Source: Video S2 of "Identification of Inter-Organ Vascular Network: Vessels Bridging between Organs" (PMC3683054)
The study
The authors use confocal and two-photon microscopy of living zebrafish larvae with fluorescent reporters to study the anatomy of blood vessels around the liver and pancreas, and whether these vessels are open and carry blood.

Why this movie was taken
It is part of the examination of blood cell circulation in this region. The larva is Tg(gata1:DsRed);Tg(fli1:egfp), 5 days post fertilization, anaesthetised with Tricaine and mounted in agarose on its side; no other treatment is given. Green is EGFP in fli1+ vessels (endothelium); magenta is DsRed in gata1+ blood cells. Liver and pancreas have no marker of their own here. Single panel, a single optical slice over time, by two-photon microscopy (1000 nm excitation, 25x water immersion lens). The printed clock runs from 0 to 7 min 23.5 s over 200 frames, about 2.2 s apart if evenly spaced; the caption's "5 frames per second" does not fit this and may be playback speed. Scale bar 50 µm.

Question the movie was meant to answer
Do blood cells move through the vessels in this region during the imaging period, and if so, through which ones?

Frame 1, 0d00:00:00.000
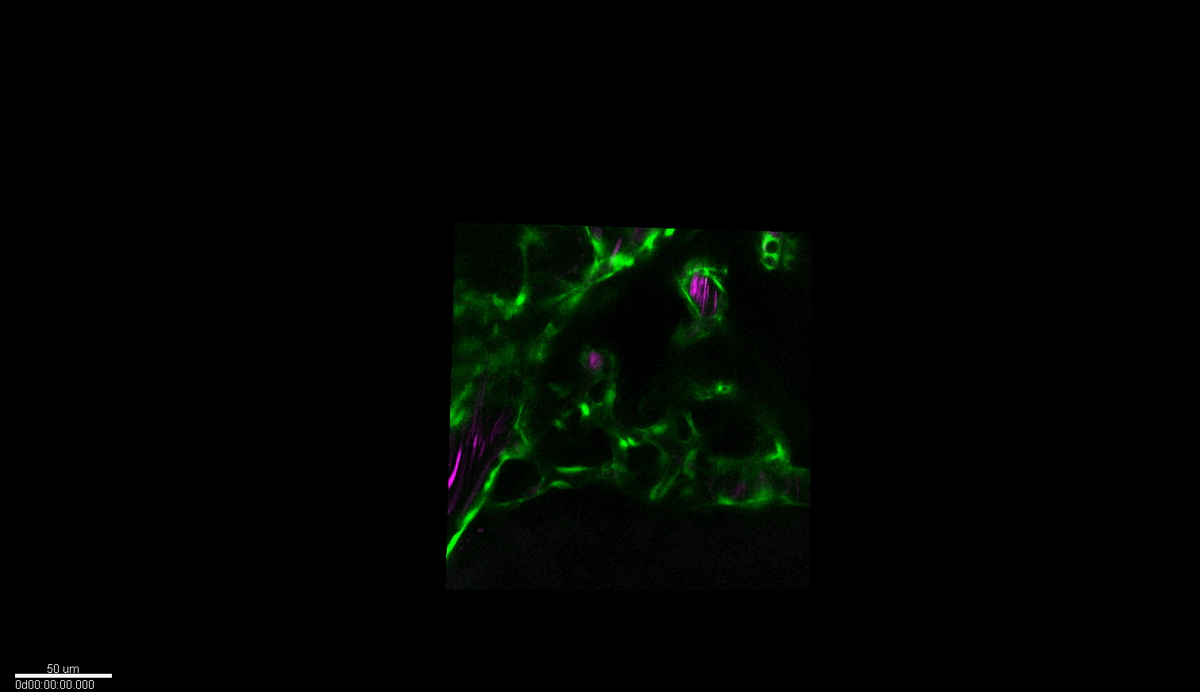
The larva is running a closed circulation, in which the heart drives red cells through endothelial tubes that supply and drain the gut, pancreas and liver. Fli1:EGFP fills the endothelial cells, and gata1:DsRed marks blood cells, mostly erythrocytes at this age. In zebrafish generally, blood from the gut and pancreas drains through portal vessels into liver sinusoids and then back toward the heart. A vessel wall alone does not prove perfusion; a lumen may be closed, or open but carrying only plasma, so the test is whether red cells pass through.

Blood already appears to be moving in the larger channels. In the broad vessel at the left edge and the wide one at upper right, red cells are drawn into long streaks inside the endothelial lining, as expected when cells travel while the laser scans. Between them, thin endothelium forms a mesh around unlabelled tissue, probably organ parenchyma. One compact DsRed spot, about the size of a red cell, sits in a small profile in this mesh; it may be slow, lodged, or crossing the plane. The lower-right vessel holds only faint signal, and most fine branches show no clear red cell. That could mean sparse traffic rather than closure, since one slice at one instant cannot tell.

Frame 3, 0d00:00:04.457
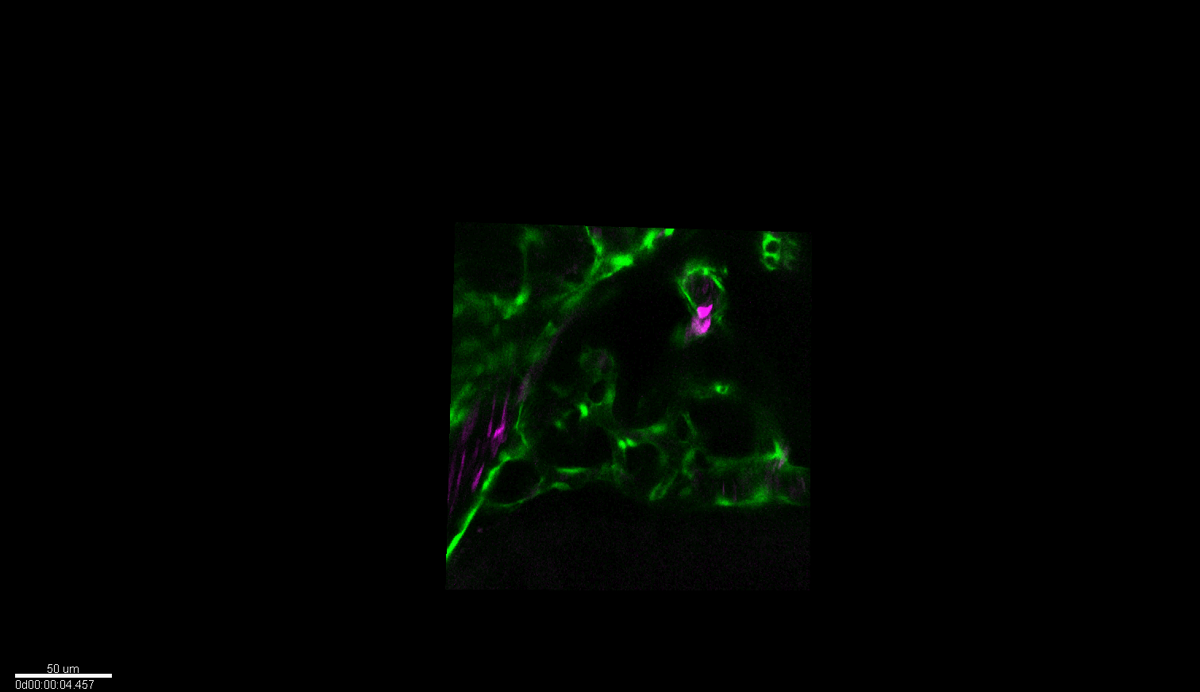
Red cells are passing through more than the large vessels. The DsRed cell in the small mesh profile had largely gone within about 2 s, so it was not lodged; it moved on or crossed the plane, which makes that profile a likely open lumen. The faint signal there now may be another cell skimming the slice.

In the broad left vessel the streaks are redrawn in every scan, so traffic is continuous and too fast to follow single cells. A faint DsRed trace now also runs up from its inner border along the edge of the unlabelled tissue, perhaps a cell in a narrow channel there.

In the upper-right vessel, streaks give way to two compact, bright cell-sized bodies at its lower end, with little signal left in the lumen above. Compact shapes mean slower cells, probably held up briefly at a bend or branch mouth, though they could be turning out of the plane. The endothelium itself is unchanged.

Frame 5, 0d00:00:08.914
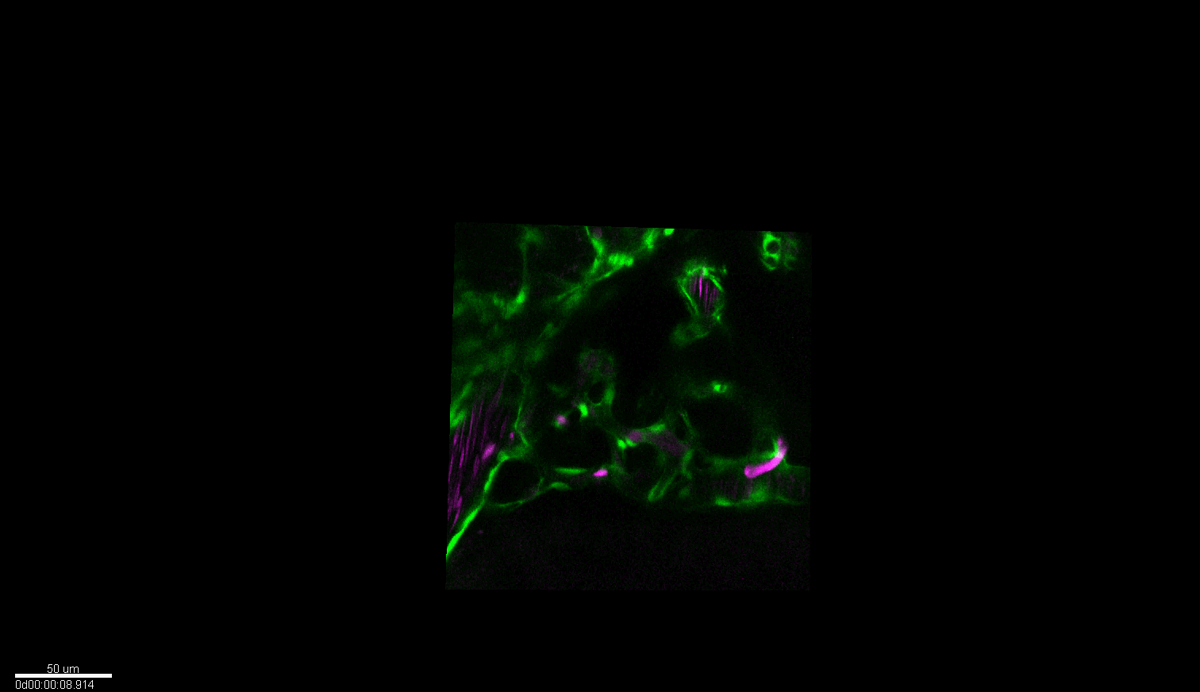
Red cells now enter the fine endothelial mesh, so several of these narrow channels are open and wide enough for cells as well as plasma. The mesh held almost no DsRed two seconds earlier. Now one compact cell lies at its left side, an elongated one sits in the slender channel along the lower border, and fainter signal fills the branch leading toward the lower-right vessel. Traffic here is intermittent, as expected of small vessels that receive few cells at a time.

A curved DsRed body about 25 µm long, too long for one resting red cell, bends from the upper corner of the lower-right vessel into its lumen. It is probably a file of cells, or one cell smeared by motion, at a branch junction; its direction cannot be read from one scan.

In the upper-right vessel, the two compact cells cleared within one scan and streaks returned, so any hold-up was brief. The trace beside the left vessel also vanished, fitting transient passage. Flow in the left vessel continues.

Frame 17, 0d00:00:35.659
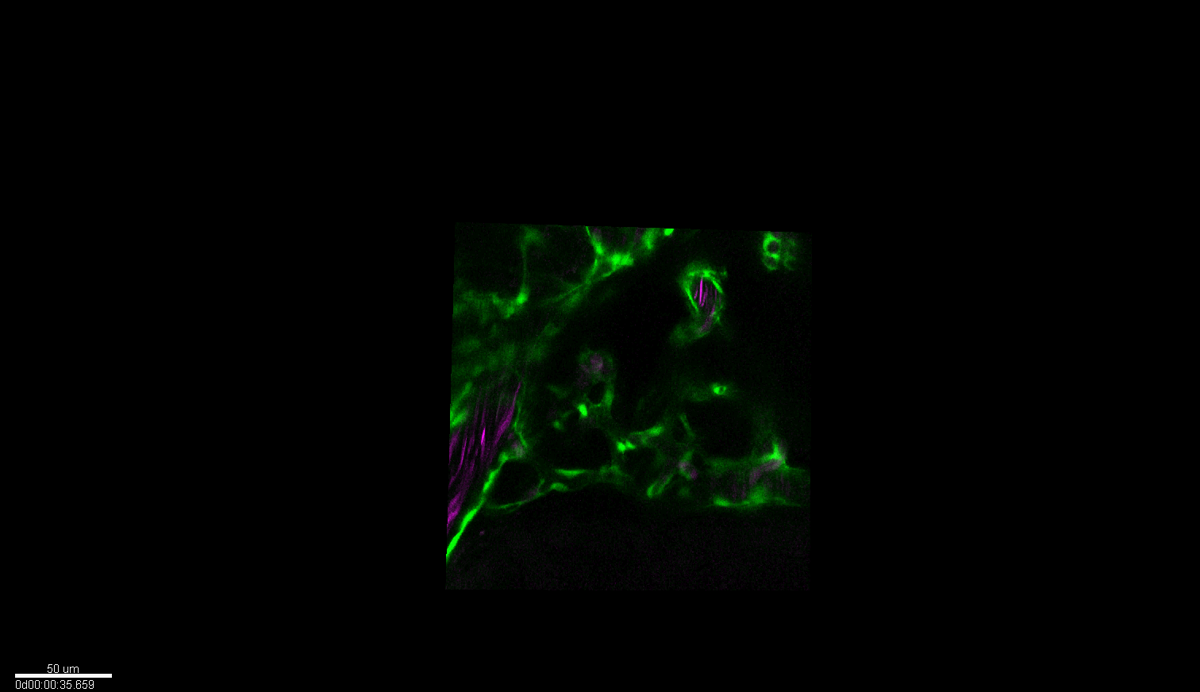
The mesh is being perfused in brief bursts while the large vessels carry red cells continuously. The cells seen in the mesh, and the curved body in the lower-right vessel, had gone within about 4.5 s, so none was lodged. At about 22 s new cells appeared: one in the branch toward the lower-right vessel, another near that vessel's near end, and an elongated DsRed body curving from the left vessel's inner border into the slender lower channel. That curve suggests the channel joins the left vessel or one beside it, though its direction is unreadable. The mesh was almost empty again by 27 s.

A bright cell crossed the top vessel at about 31 s, when the faint trace beside the left vessel also reappeared, supporting a narrow channel there. Now weak signal fills the rounded profile atop the mesh and retraces the curved path in the lower-right vessel, which supports a reused route there. Uneven cell entry at branch points probably explains the gaps, but cells passing between scans or outside the slice would be missed.

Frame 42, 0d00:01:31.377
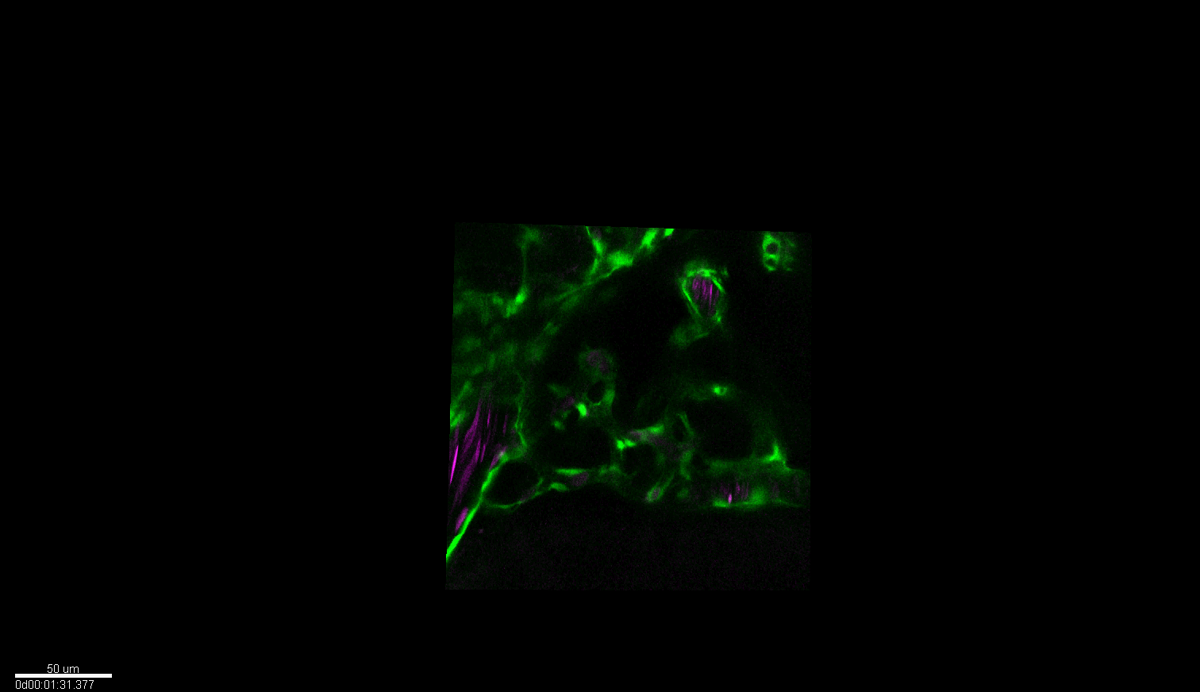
Red cells are crossing the mesh at very different speeds along joined routes. At about 53 s, one DsRed body nearly 60 µm long curved from the mesh's left side, over its bright endothelial node and down to the mesh's lower border, tracing an open connection. It is probably one or a few cells stretched because they moved along with the scan, and it had cleared by the next scan. At about 60 s weaker DsRed crossed the same gap into the branch toward the lower-right vessel, so the route probably forks there.

Traffic below that branch is far slower. A dim DsRed body sat at the mouth of the short endothelial tube from about 51 s, was inside the tube by 74 s and is still there, having crept about 18 µm in 40 s. It is most likely one red cell squeezed in a narrow lumen. It went from branch into tube, as a brighter cell also did at 42–45 s, which gives this segment a direction.

The trace beside the left vessel returned brightly at about 45 and 74 s, strengthening the case for a reused path. Both profiles of the far upper-right pair held DsRed at about 38 s, so both are probably open. The lower-right vessel keeps showing weak, variable streaks. A bright cell at the upper-right vessel's side wall at about 62 and 82 s suggests a small adjoining branch.

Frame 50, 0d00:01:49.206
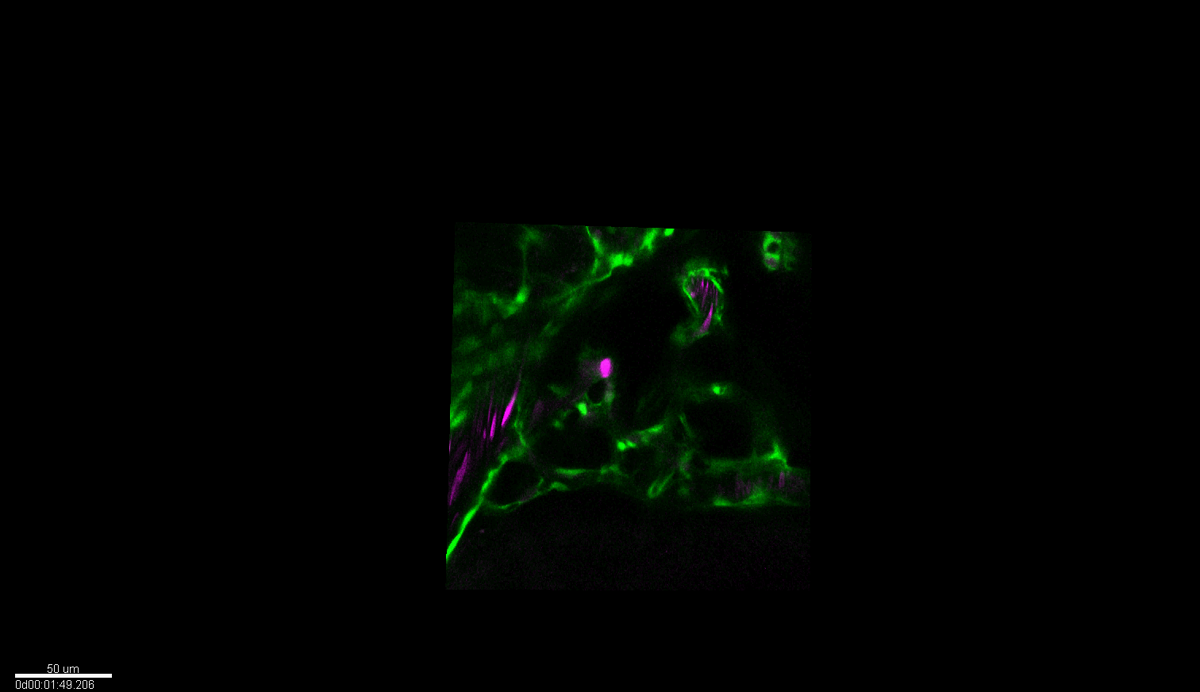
The mesh goes on receiving cells one or a few at a time, by two routes at once. At about 105 s a DsRed body about 45 µm long ran from the mesh's left side, over the bright endothelial node and across the gap into the branch toward the lower-right vessel, while a shorter body lay in the lower channel. This retraces the connection used at 53 s and shows that it also feeds, or drains, that branch. Both bodies had cleared by the next scan.

The rounded profile at the mesh top held weak, diffuse DsRed for most of the interval; the signal strengthened at about 107 s, and a sharp, bright body about 10 µm long now sits at its edge. It is probably a single red cell, moving slowly enough to keep its shape, and the earlier haze probably came from cells just outside the slice.

The slow cell in the short tube had left by 94 s, so that hold-up was temporary. At about 107 s a thin DsRed thread about 25 µm long rose from the branch toward the upper-right vessel, perhaps a narrow vessel between them. Both large vessels keep streaking, the lower-right vessel still carries fainter traffic, and the far upper-right pair is again marked, as it was earlier.

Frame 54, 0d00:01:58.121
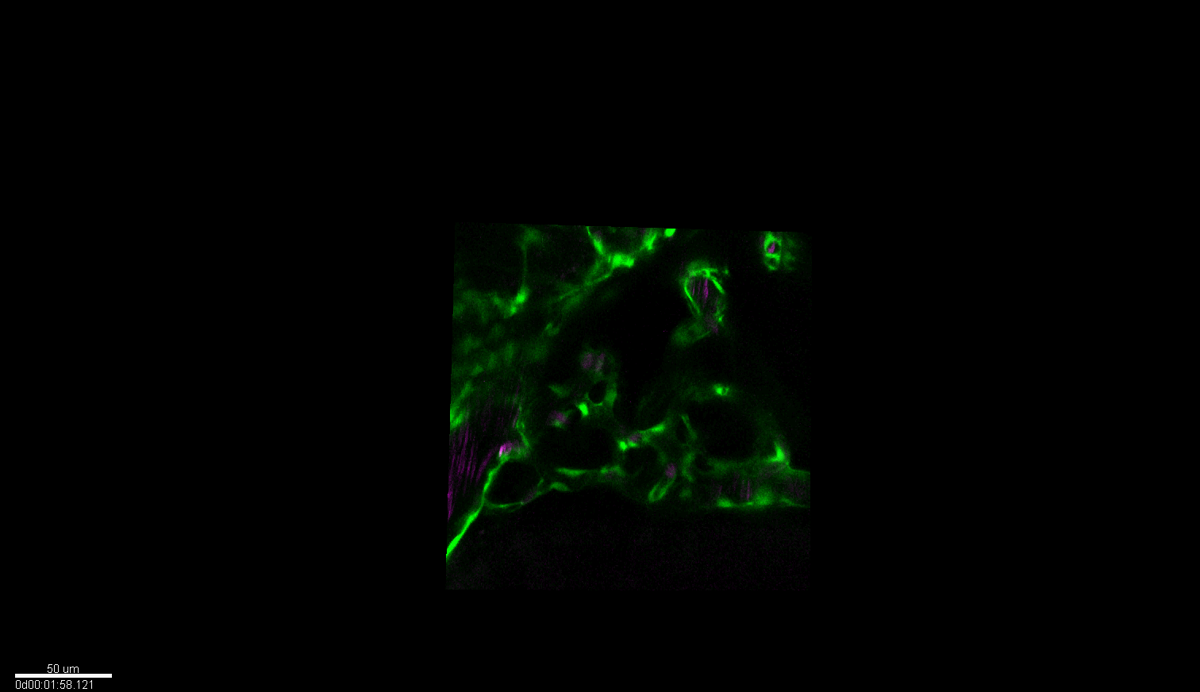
Red cells are slowing at the inner wall of the left vessel, close to where the slender channels meet it, while the stream beside them stays fast. A compact DsRed body sat there at about 114 s, and another now curves around the endothelial corner toward the mesh. This supports the suspected branch mouth, though drag at the wall alone could slow the cells, and entry into the branch was not seen.

The bright cell atop the mesh left the slice within about 2 s, so it was not lodged; the haze it left behind probably comes from cells just outside the plane. Weak signal has stayed in the branch toward the lower-right vessel for three scans, from either a slow cell or several in succession. Below it, another dim body at the mouth of the short tube advanced about 2 µm toward the tube between 116 and 118 s, in the same sense as the cells that entered it before. A compact cell crossed the lower-right vessel near its lower wall at about 116 s and has gone.

In the far upper-right pair, DsRed moved from the lower profile at 109–114 s to the ringed one since 116 s, so both small vessels go on receiving cells.

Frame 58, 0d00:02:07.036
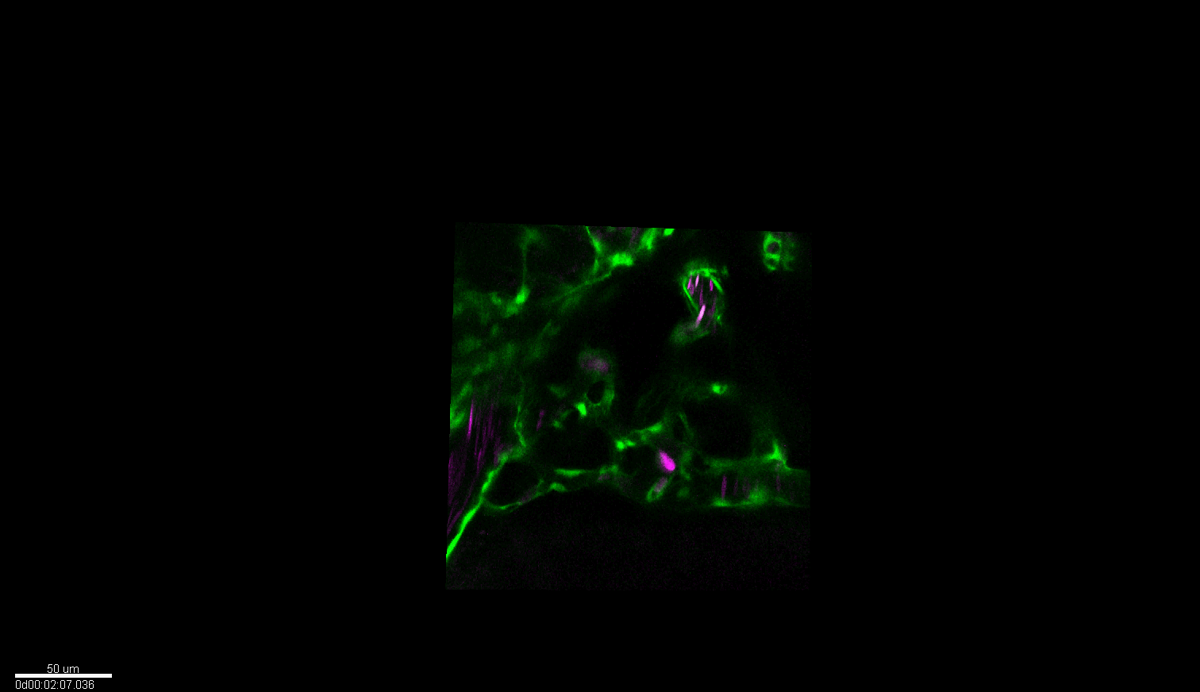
A red cell has stalled, or nearly so, in the widening of the mesh branch that leads toward the lower-right vessel. By 125 s a sharp, bright body about 11 µm long filled the spot, and at 127 s it has almost the same shape and has shifted by only about 1.4 µm, toward the short tube. An identical replacement cannot be excluded, but one nearly halted cell is likelier.

The cause is probably ahead of it. A dimmer cell at the tube mouth has crept about 11 µm since 116 s, roughly 1 µm per second, and is now inside the tube, close in front of the bright one. The two look like a short queue at a narrow outlet, although low local pressure could slow them equally. Their steady advance shows flow from the branch into the tube, as with the slow cell that crept through before 91 s.

The slow cell at the left vessel's inner wall cleared within about 2 s, leaving its route unresolved, and streaming there continues. The haze atop the mesh faded, then returned, while DsRed in the far upper-right ringed profile stayed until about 123 s and then weakened, both fitting intermittent passage.

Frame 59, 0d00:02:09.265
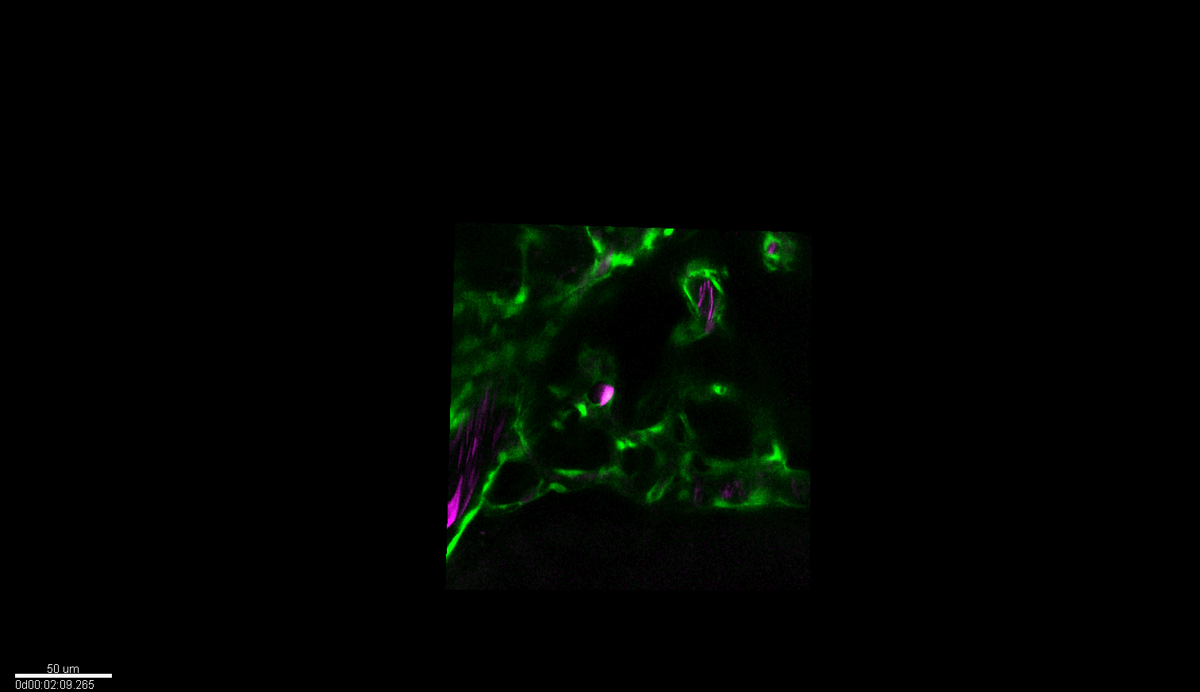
The mesh branch has released its held red cell, so that stall was a pause of a few seconds and not a blockage. The bright body seen in two successive scans is gone within about 2 s, and the cell creeping through the short endothelial tube ahead of it has left too. That both cleared together fits a queue that moved on through the tube once the front cell got free, but a move out of the slice would look the same.

A red cell now occupies the ringed profile just below the top of the mesh, which was dark a scan earlier. It fills roughly the right half, leaving a nearly dark remainder that is probably plasma, so this open lumen is wider than the cell. The haze just above faded at the same time; perhaps that cell moved down through a connection, though the passage was not seen.

DsRed has also returned to the far upper-right ringed profile, supporting repeated perfusion. The large vessels keep streaming.

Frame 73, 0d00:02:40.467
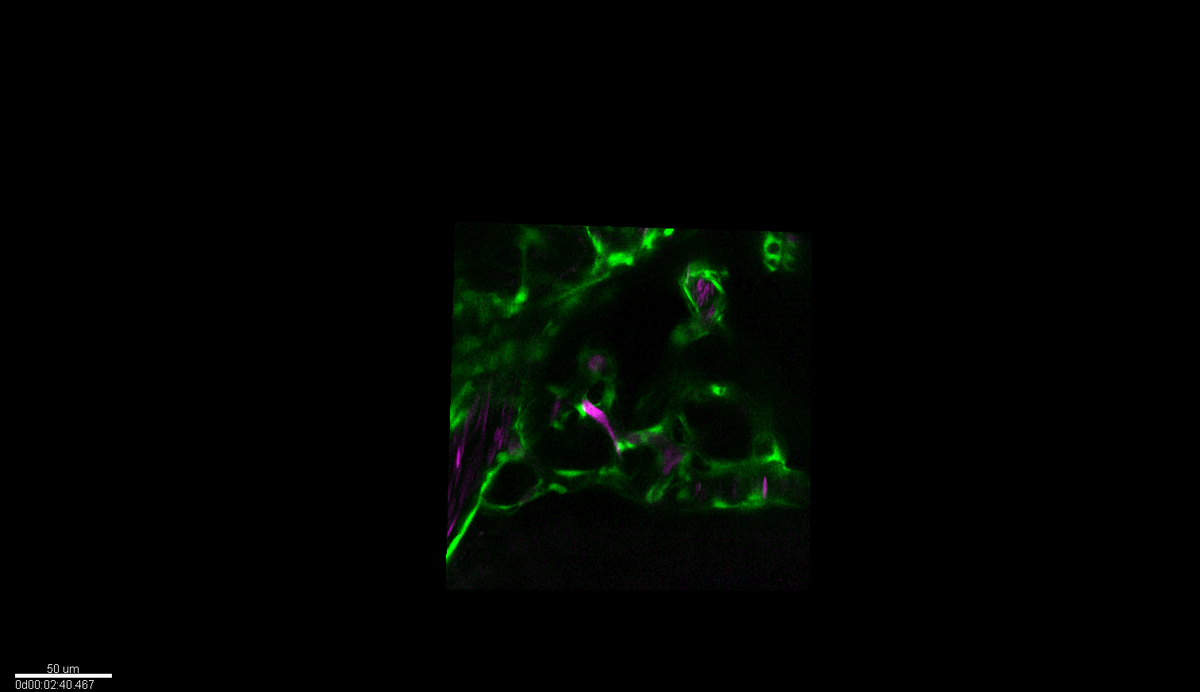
A red cell, or a short file of them, is crossing the mesh by a connection with only a faint endothelial wall. A tapered DsRed body about 30 µm long runs from the bright node below the ringed profile to the fork beside the branch leading toward the lower-right vessel. Cells marked this same gap at about 53, 60 and 105 s, and again at 145 s, so it is a reused capillary, probably with very thin walls. At 53 s they continued to the mesh's lower border and at 105 s into the branch, which supports a fork at its end. One moving cell stretched by the scan could give the present length, and direction here is unresolved. Weaker DsRed in the branch and its widening suggests other cells farther along.

The ringed profile was dark again by the next scan, so its cell was not lodged. A compact cell also lay at the left vessel's inner corner at about 140 s and had left by 143 s, again suggesting a branch mouth. At about 154 s a short DsRed thread again rose from the branch toward the upper-right vessel. The large vessels keep streaming, and a sharp streak in the lower-right vessel shows continuing traffic there.

